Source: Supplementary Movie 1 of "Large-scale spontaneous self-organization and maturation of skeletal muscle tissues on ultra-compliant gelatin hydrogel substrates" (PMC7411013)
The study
The authors grow C2C12 mouse myoblasts, a muscle precursor cell line, on flat gelatin hydrogels without any imposed pattern. The gels are cross-linked with the enzyme transglutaminase (TG) and differ in stiffness. The cells are switched to low-serum medium so that they differentiate and fuse into myotubes. The authors ask how substrate stiffness affects myotube organization and functional maturity over up to three weeks.

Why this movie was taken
It is part of the check of functional maturity. It shows a living, unstained culture in bright field on the softest gel of the three compared (2.5% w/v gelatin, 10 U/ml TG, about 1 kPa) at day 12 of differentiation. Companion movies show other gels or a later day. There is a single panel, with no fluorescent marker and no stimulation described. Scale bar 1000 µm. The frame interval and playback speed are not stated, and no clock is printed.

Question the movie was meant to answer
Do the myotubes show any activity of their own at this stage, and if so, how is it distributed across the field and over time?

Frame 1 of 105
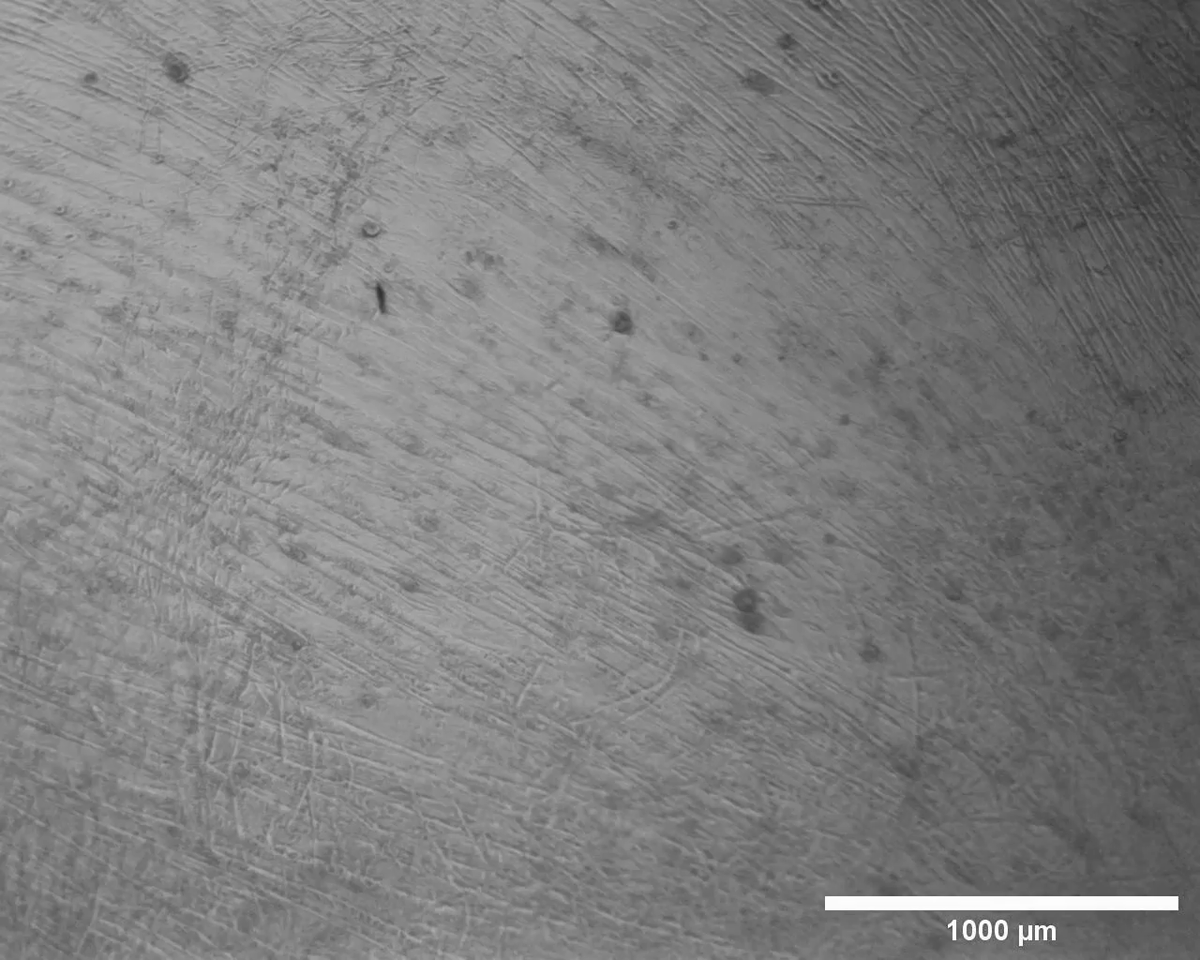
The culture is a nearly continuous sheet of C2C12 muscle, twelve days after low serum pushed the myoblasts out of the cell cycle and into fusion. Fusion yields myotubes: long syncytia whose many nuclei share one cytoplasm, in which actin and myosin assemble into sarcomeres. In a mature myotube, depolarization of the membrane releases calcium from the sarcoplasmic reticulum, and calcium binding to troponin lets myosin pull on actin. In other cultures, aneural myotubes can fire and twitch spontaneously. The soft gel, at about 1 kPa, should yield when they pull, so shortening could show as displacement of cells and their surroundings. With no stimulation described, any repeated local twitching would point to activity of the myotubes' own.

Here the myotubes have aligned with their neighbours without an imposed pattern: refraction at their edges reveals parallel bundles that sweep obliquely across most of the field and turn steeper toward one corner. Order is local, because some thin processes cross the main direction, and disordered patches interrupt it. Scattered rounded bodies are probably dead or detached cells, useful as passive markers if they are attached. Sarcomeres cannot be resolved at this magnification, and one still frame cannot tell resting myotubes from contracting ones.

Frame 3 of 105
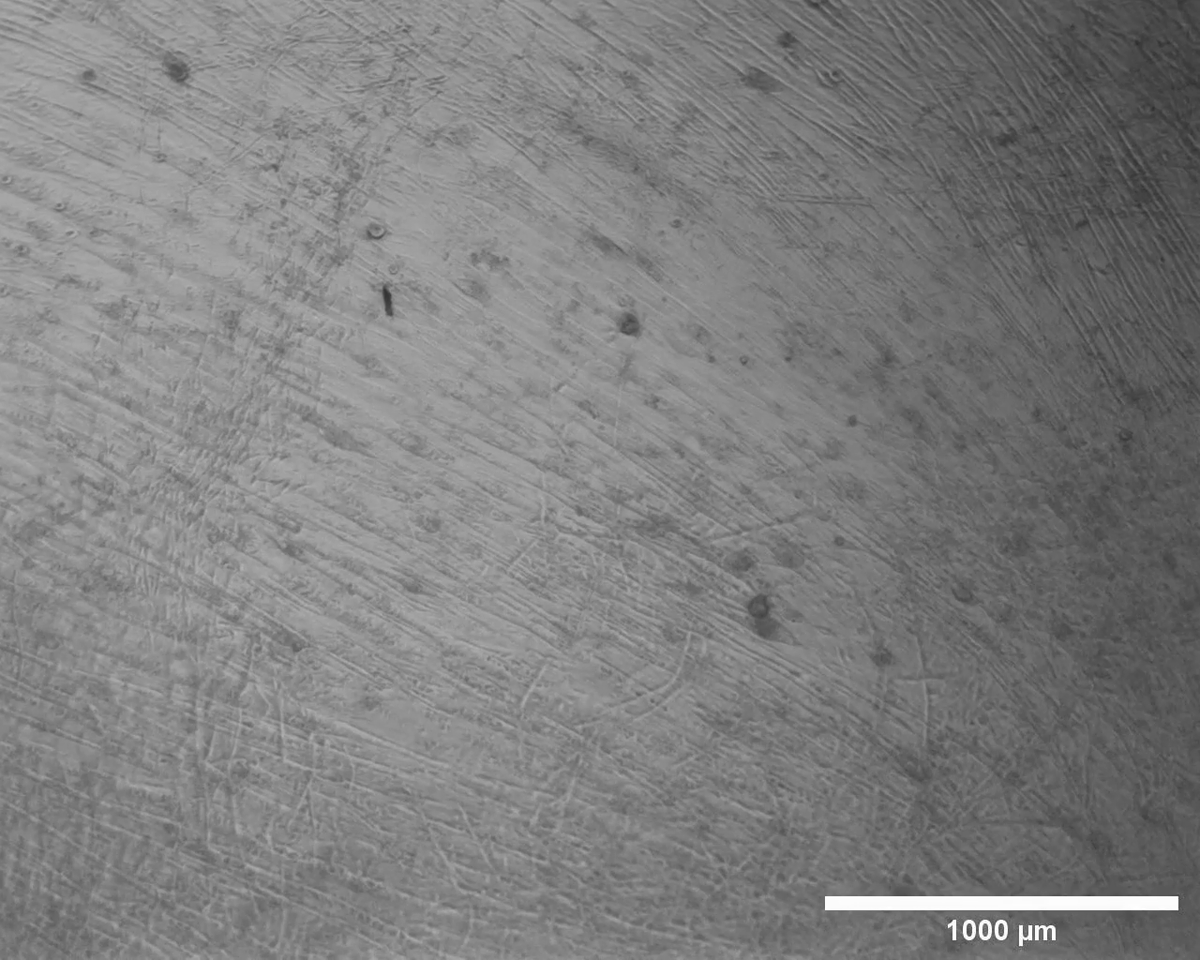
The sheet is already under changing muscle force: tissue in the lower centre slides about 40 µm down and right and the centre about 20 µm, roughly along the local myotube axis, with most of the motion completed in the first frame step. Bodies near the top hardly move and those at the far left edge shift about 15–20 µm the opposite way, so this is deformation of the sheet, not stage drift. The attached bodies travel with the bundles around them, which suggests myotubes pulling together on neighbours and the compliant gel. Detail lying across the motion sharpens most, so the sheet was probably still moving in the first frame.

Displacement dwindles toward the right edge, so tissue there is slightly compressed while tissue to the left is stretched. That fits active shortening on the right, but also relaxation of myotubes that were contracted in the first frame. One movement cannot separate these; a return stroke and repeats would show whether this is a spontaneous twitch rather than a passive disturbance.

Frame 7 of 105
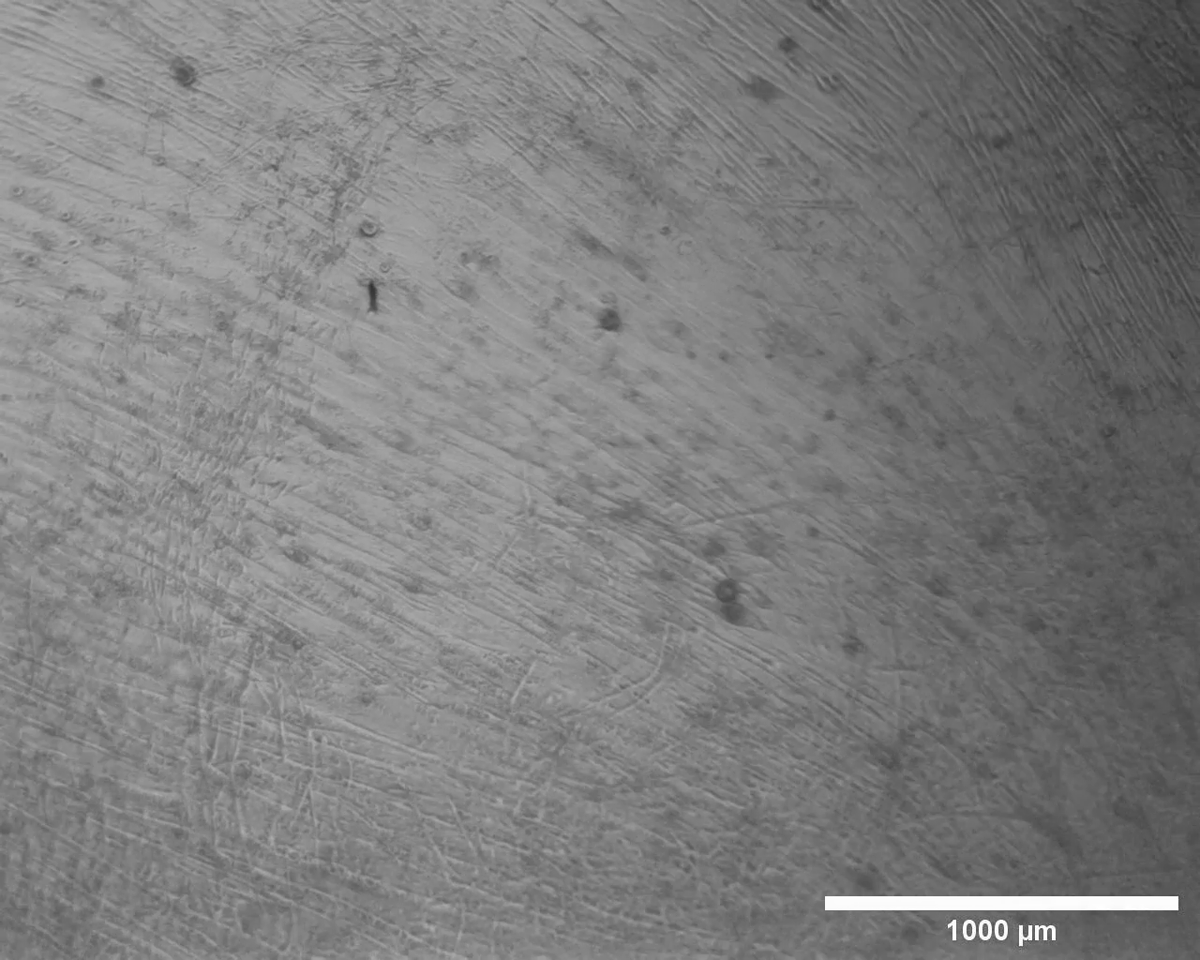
The myotubes make a strong shared contraction after a pause. The sheet stays almost still through frame 6, then the whole displacement appears in a single frame step. Bodies at lower centre jump about 100 µm up and left, those near the centre about 50 µm, while the upper-left tissue moves the opposite way, down and right. Tissue converging from both sides means the bundles between are shortening; the right side is stretched toward the less mobile edge. Stage drift or fluid flow would not produce this.

The reversal suggests that the earlier slide was relaxation of muscle already contracted at the start, rather than shortening on the right. With no stimulation described, the likely cause is spontaneous firing, calcium release and cross-bridge cycling in many myotubes nearly together. How they synchronize is unresolved: electrical coupling or mechanical pulling could contribute, and passive cells are dragged along. Softer detail in the moving region probably reflects tissue leaving focus, or motion blur. The return stroke is not yet seen.

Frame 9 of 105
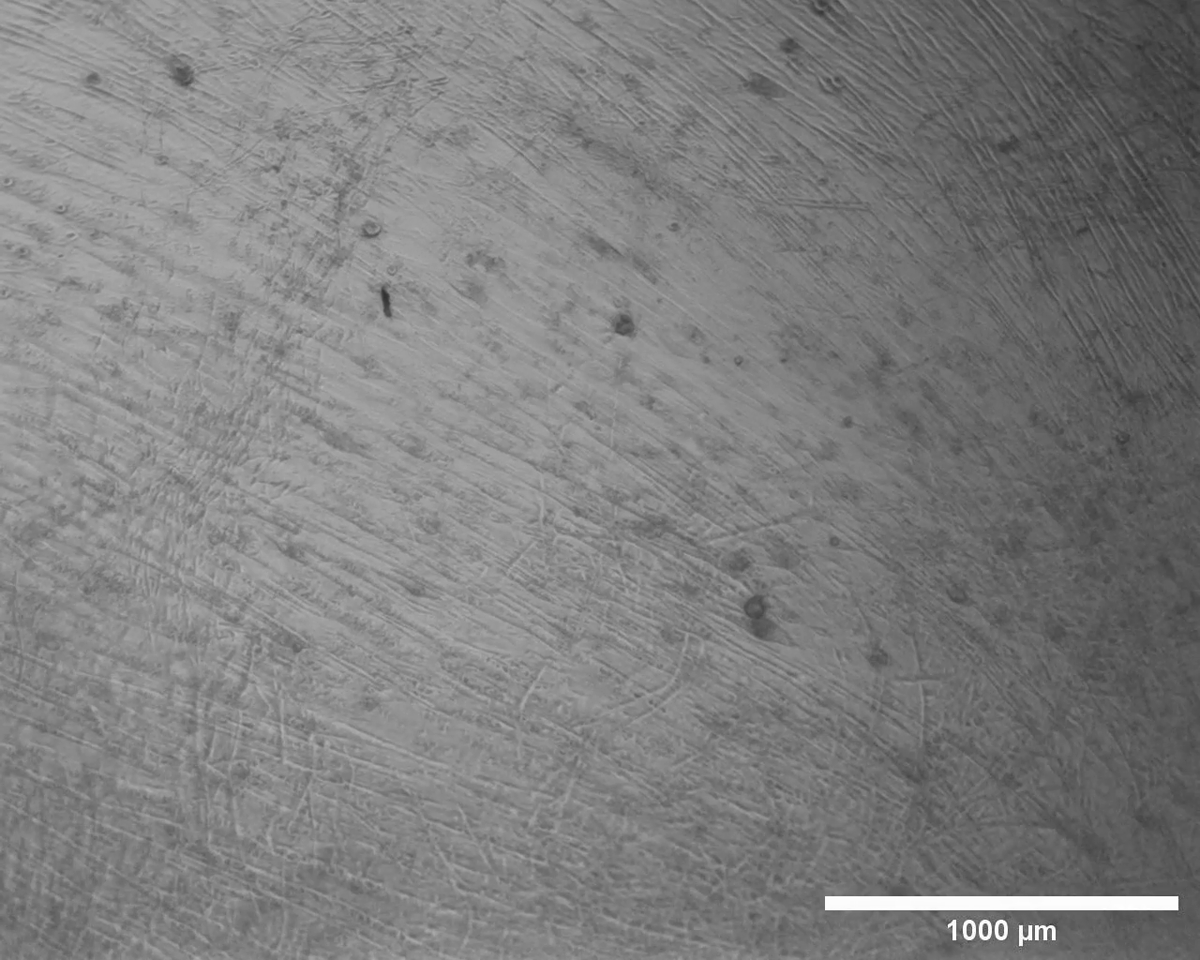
The muscle sheet relaxes, giving the return stroke that the contraction lacked. Bodies at lower centre travel back about 90 µm down and right, close to their earlier 100 µm excursion, and those near the centre return about 40 µm. Tissue at the far left moves the other way, up and left, so the sheet spreads from both sides as bundles lengthen. Probably calcium is pumped back into the sarcoplasmic reticulum, cross-bridges detach, and the stretched gel and neighbouring tissue recoil. This near reversal favours an elastic twitch over tearing or drift.

The bundles do not move in unison. One frame after the contraction, the lower centre has recovered only about 20 µm and the centre has barely moved; most recovery comes in the next step. Meanwhile bodies in the upper right are pulled roughly 30–45 µm down and right, then mostly spring back. Those steeper myotubes may fire slightly later, or be dragged as tension redistributes; motion alone cannot decide. Spontaneous rhythm still needs repeats.

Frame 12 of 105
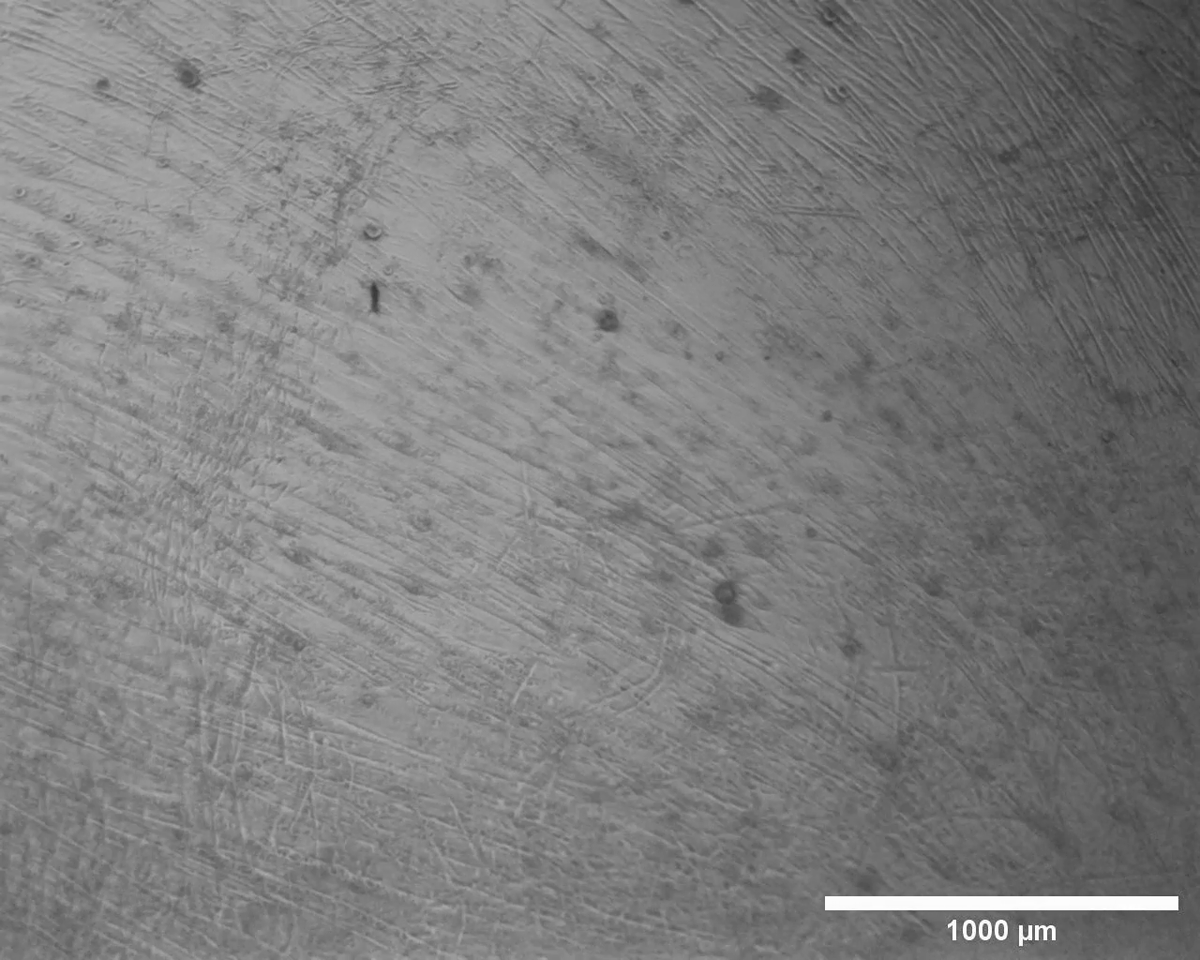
The muscle sheet twitches a second time, which is the repeat the earlier notes needed, and this time the upper regions move first. The lower centre and far left finish relaxing and stay nearly still through frame 11, but by then upper-right bodies have already been pulled about 15–25 µm down and right and upper-left ones about 12 µm. Most of the displacement appears in the last frame step: bodies at lower centre are pulled about 90–100 µm up and left and those at the centre about 50 µm, tissue at the far left moves about 50 µm the other way, and the upper right moves a further 25–40 µm. One body between them, upper left of centre, ends almost where it began, marking a balance point between opposing pulls.

Similar size and geometry, within five frames of the first twitch, favour recurrent spontaneous excitation of the same myotube network, though two beats do not prove a steady rhythm. In the first twitch the upper right lagged the lower centre; here it leads. That argues against a fixed delay between the regions and suggests that activity can start in different places. Electrical and mechanical coupling remain indistinguishable.

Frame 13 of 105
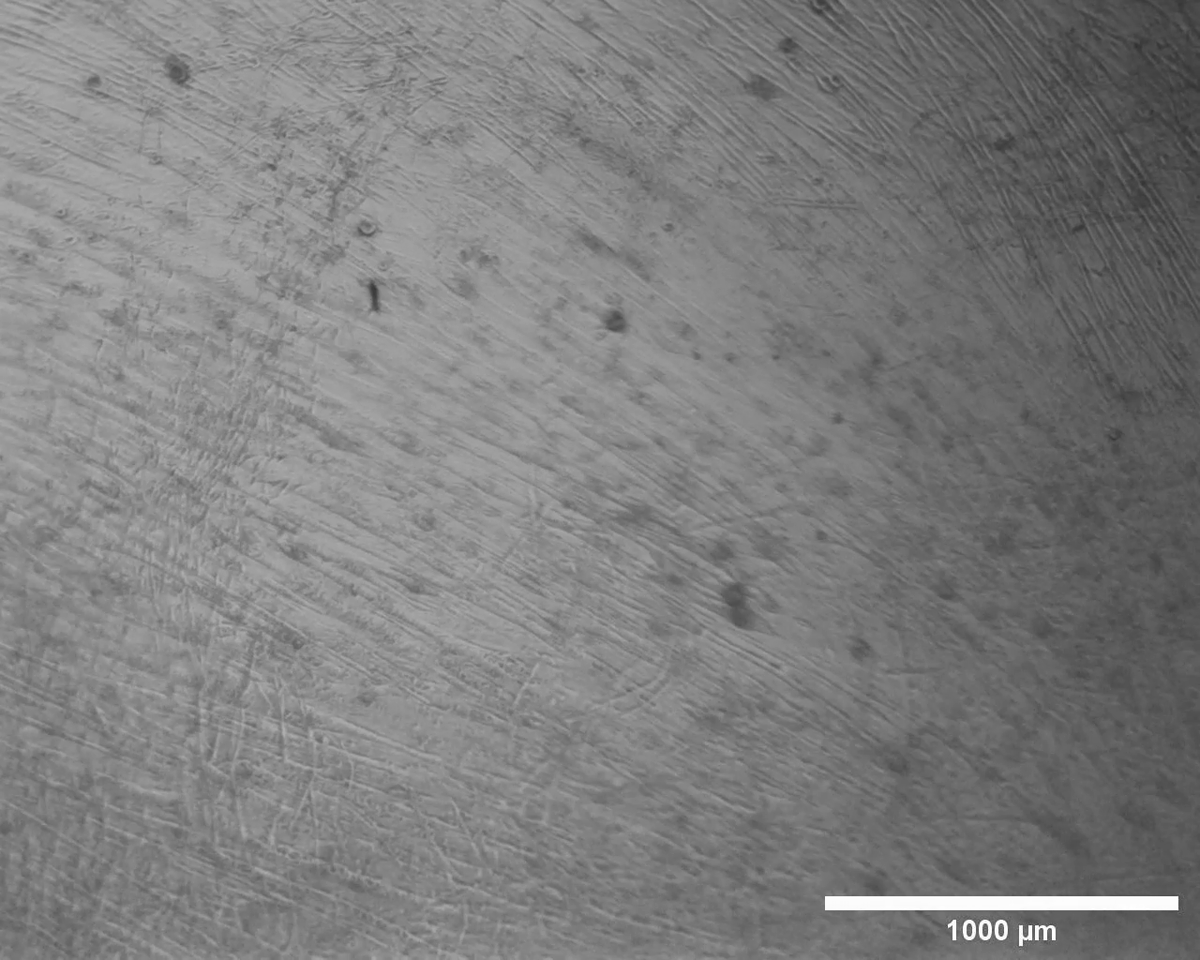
The muscle sheet begins to relax within one frame step of its second twitch, and the tissue lets go unevenly. Bodies in the upper right spring back about 35–40 µm up and left, undoing most of their pull, and those at the upper left return roughly 30–35 µm. The lower centre has recovered only about 30 of its 90–100 µm and the centre about 20 of 50. The dark rod hardly moves, whereas the body above it, the balance point one frame ago, is drawn about 20 µm up and left, so the neutral zone shifts as tension redistributes.

The regions that moved first are also the first to recover. This reverses the first twitch, in which the lower centre was already recoiling while the upper right was still being pulled, and it fits activity that began earlier in the upper regions this time. Some lower-centre bundles probably still hold bound cross-bridges, though viscous drag of tissue and gel could also slow recoil where the excursion was largest.

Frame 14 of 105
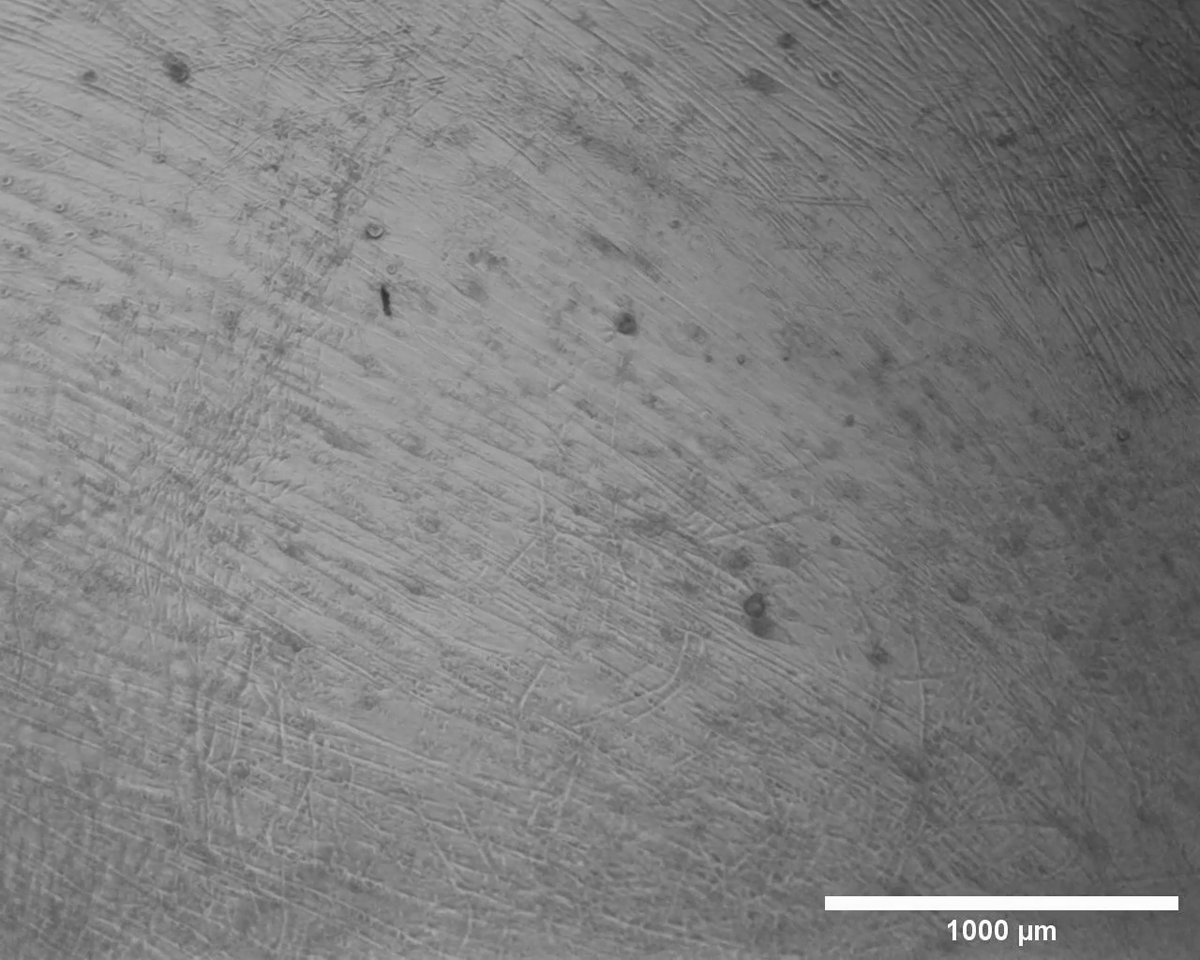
The muscle sheet completes most of its second relaxation in this step, with the lower centre, which lagged one frame ago, now catching up. Bodies there slide about 60 µm down and right, which added to the earlier 30 µm repays nearly the whole pull. The centre returns about 30 µm more, while the upper right, already largely recovered, moves only 10–15 µm. The near-complete return again suggests elastic recoil of gel and tissue as cross-bridges let go, with little lasting slip or tearing.

Thin processes lying across the motion, which had faded in the lower centre and lower right, become sharp again, as expected if the recoil is slowing.

Tissue upper left of centre, around the rod and the body above it, now moves about 20–35 µm down and right, while a body nearer the upper-left corner stays still. The neutral zone therefore keeps shifting during relaxation, so it is not a fixed anchor.

